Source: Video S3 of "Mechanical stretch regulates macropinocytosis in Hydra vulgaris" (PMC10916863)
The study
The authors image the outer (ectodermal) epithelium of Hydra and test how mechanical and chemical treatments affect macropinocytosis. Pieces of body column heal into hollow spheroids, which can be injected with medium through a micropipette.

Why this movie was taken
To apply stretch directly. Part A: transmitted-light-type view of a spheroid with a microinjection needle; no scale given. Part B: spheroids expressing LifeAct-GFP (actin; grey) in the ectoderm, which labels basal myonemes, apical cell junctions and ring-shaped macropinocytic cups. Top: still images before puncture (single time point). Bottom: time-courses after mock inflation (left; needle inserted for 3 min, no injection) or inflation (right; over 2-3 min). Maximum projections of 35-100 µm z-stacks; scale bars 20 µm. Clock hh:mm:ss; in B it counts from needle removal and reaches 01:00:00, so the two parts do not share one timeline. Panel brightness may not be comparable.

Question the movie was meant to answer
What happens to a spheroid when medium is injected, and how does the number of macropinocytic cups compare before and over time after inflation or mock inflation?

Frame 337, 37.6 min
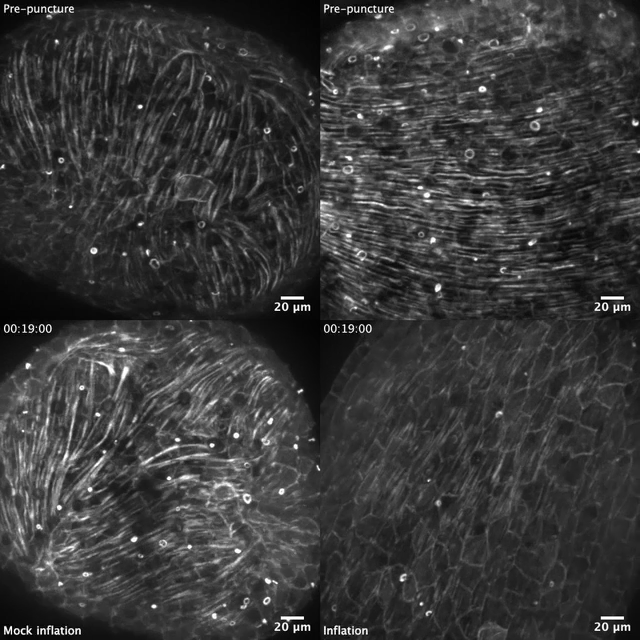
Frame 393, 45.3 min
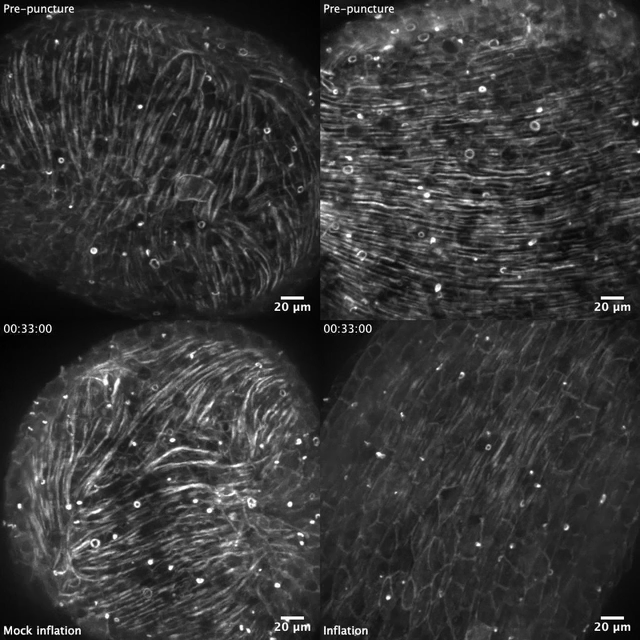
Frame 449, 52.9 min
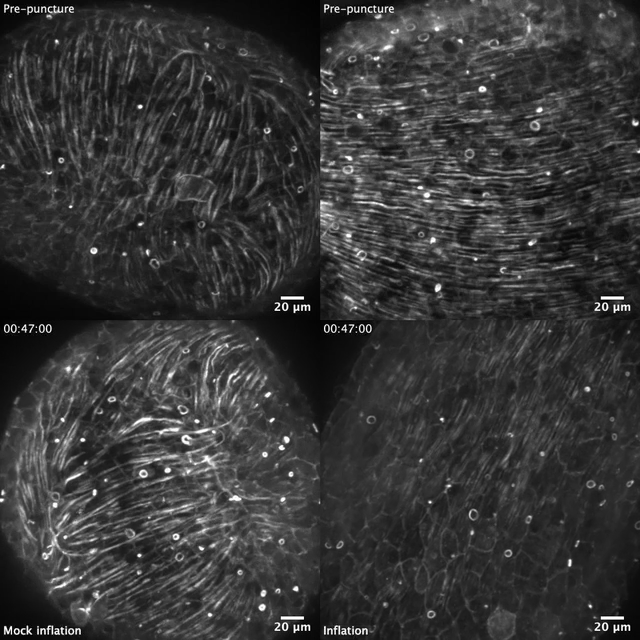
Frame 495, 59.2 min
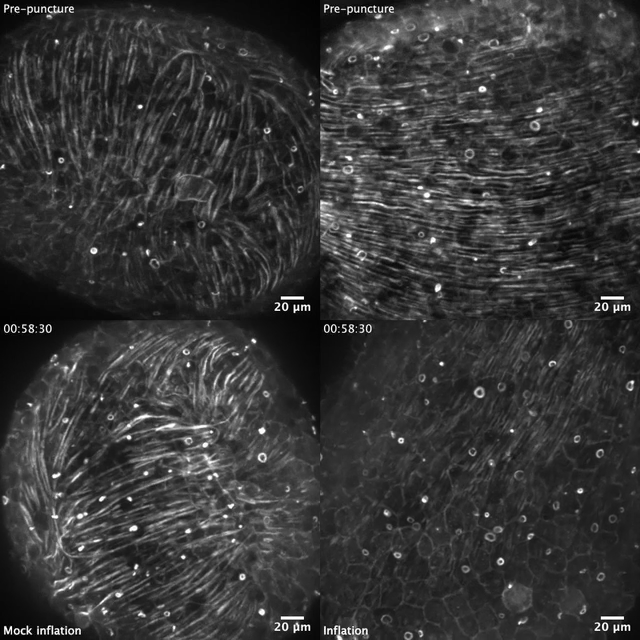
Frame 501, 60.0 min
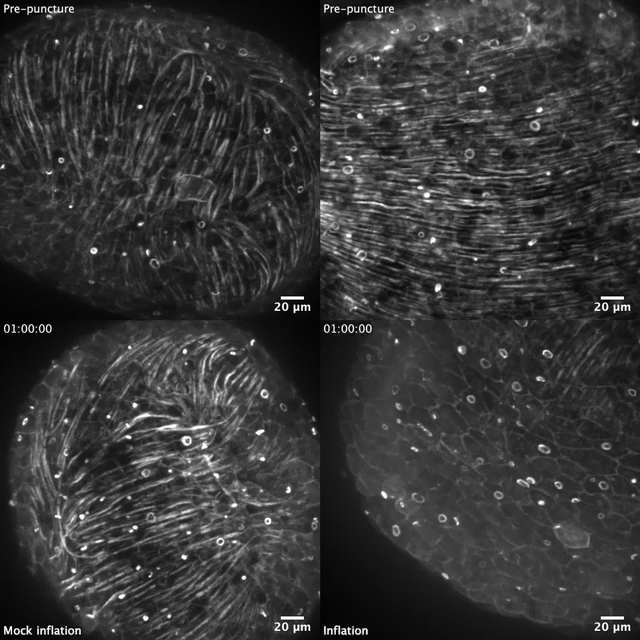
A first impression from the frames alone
Cup recovery after stretch comes in waves. Seen: after about 25 min of near absence, open actin rings appear at 28-31 min. Many become compact spots by 33 min, numbers fall at about 34-40 min, and rings rise again by 43-47 min. The mock ectoderm shows no comparable lull in the same period. Inference: cells released from a common block may restart together and then share a refractory interval, or the tissue may pass through slow cycles of tension or calcium. A smooth recovery driven by slow leakage alone would not predict a dip. Small counts and slight tissue drift could mimic a wave.

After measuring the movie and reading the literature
Waves of cup recovery are not shown
In the one stretched Hydra spheroid filmed, returning fluid-drinking cups dip in number at about 34-39 minutes, but the starts of new cups are not detectably clustered and no second spheroid was available, so repeated waves are not established and chance is the likelier cause.

When a Hydra spheroid is inflated its ectoderm loses actin-ringed macropinocytic cups, which return as it relaxes. The first reader saw waves in the return. No second inflated LifeAct spheroid, blind count, 3D stack or joint calcium-actin recording was available, so repetition and cause are untested.

Seen, in 1 of 1 spheroid: loose counts rise from 24 per field at 24 min to 41 at 30 min, fall to about 30 at 36-38 min and reach 46 at 44 min, with a smaller dip at 46 min. The brightest structures fall from 21 to 7. Tissue sharpness and panel brightness stay steady. A 31-pixel tissue jump at 31 min carried some cups out of view, yet the dip remains in tissue always visible, 27 to 21 to 30. Three of four quadrants dip. The mock panel also falls 10-20% at 34-36 min, so its contrast with inflation is one of depth.

Waves predict clustered births. None of seven birth-series tests shows excess clustering (p=0.29-0.87), although about 200 births give limited power. Tracked structures last a median of 6.75 min, so a standing count drifts even with random starts. Randomised-start simulations in always-visible tissue reproduce the dip at three of four cut-offs (p=0.13-0.32).

Evidence the other way is real. At the strictest cut-off the dip is unusual (p=0.006 and 0.011; uncorrected), and no strict birth occurs at 34-36 min in always-visible tissue. In uninflated body-column samples, only 2 of 19 mid-cut-off windows dip as far as 0.53, and 0 of 15 with mean counts above 20; 1 of 14 strict windows reaches 0.69. The dip therefore sits at or beyond the top of the control range. A single synchronised first cohort stays possible, about one in four.

Mechanisms are not supported. Calcium pulses in the paper's one GCaMP spheroid come mostly 1-3 min apart, not 12, but that is another spheroid. The jump at 31 min precedes low bright births, but the low at 44-48 min has no such jump.

The paper's figure of this experiment has only two time points, and its review file reports no obvious actin fluctuations alongside calcium waves. The nearest opened paper shows one macropinocytosis wave in compressed frog embryos; a lull during recovery from stretch would be new. I judge chance, smoothed by long visibility, more likely (about 60%). Birth counts in the authors' other inflated spheroids would decide.

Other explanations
1. One synchronised cohort with a shared pause after release (about 17%). For: several of 7 example structures open at about 25-29 min and shrink by 33-35 min; bright cups drop steeply; control windows rarely dip as far. Against: 7 of 7 birth tests show no overdispersion; 1 of 4 quadrants does not dip; later humps at about 43, 52 and 58 min are unevenly spaced. A refractory interval per cell was not measured.

2. A tissue movement at 31 min that briefly suppresses cups (about 13%). For: the jump at frames 384-386 precedes low bright births (7 then 8 per 2 min, from 11-13); ionomycin raises calcium, causes contraction and reduces cups in this tissue. Against: one event only; the birth low at 44-48 min has no comparable jump; whether the jump is contraction or passive shift is unknown.

3. Slow calcium cycle (about 5%). Against: in the 1 GCaMP spheroid in S4B, pulses from 13.7 min on are 1.0-3.3 min apart with one gap of 5.2 min, not about 12 min. For: Figure 4D shows irregular late bursts with large SD. It is a different spheroid, so this is not excluded.

4. Artefact alone, such as drift, focus, display or detection (about 5%). Against: steady sharpness and mean, dip kept in always-visible tissue. For: dip depth depends on cut-off, and edge loss contributes.

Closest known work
Nearest opened: PMC12185762. Compression of Xenopus embryos triggers a rapid wave of macropinocytosis, with an event in nearly every cell. Same: mechanical change can synchronise macropinocytosis across an epithelium. Different: imposed compression and one wave; the passages read describe no lull and second rise after stretch. Left as new, if real: a brief lull during recovery from stretch in Hydra.
PMC10916863 (source, opened): same movie, recovery but no waves; cup lifespan 109 +/- 32 s in threaded body columns, shorter than my filtered tracks, with different preparation and definition.
PMC11925399 (opened): transient contractions and minutes-long stretching events in regenerating Hydra; no cup counts in the passages read.
PMC7452734 (opened): Hydra contraction bursts; no cups in the passages read.
PMC8664257 (abstract only): inflation-deflation cycles of Hydra spheroids.
PMC4289068 and PMC5481797 (abstracts only): circular dorsal ruffle dynamics within cells; leads only.

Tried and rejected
First detector run gave no output. Ring-hole detection missed most open rings, so open-ring versus compact-spot phase was never counted reliably. Low cut-offs count junction corners. Registration between distant frames is imperfect (correlation 0.24-0.67, residual up to 3.6 px), so some tracks split or merge. Minute-by-minute comparison of tissue jumps with births showed no consistent link. My earlier statements that mock has no lull, that control dips simply bracket the observed ones, and that there is only one dip were too strong and are corrected here. The paper was opened before the statistics were finished. All 40 calls are used, so no further test could be run.

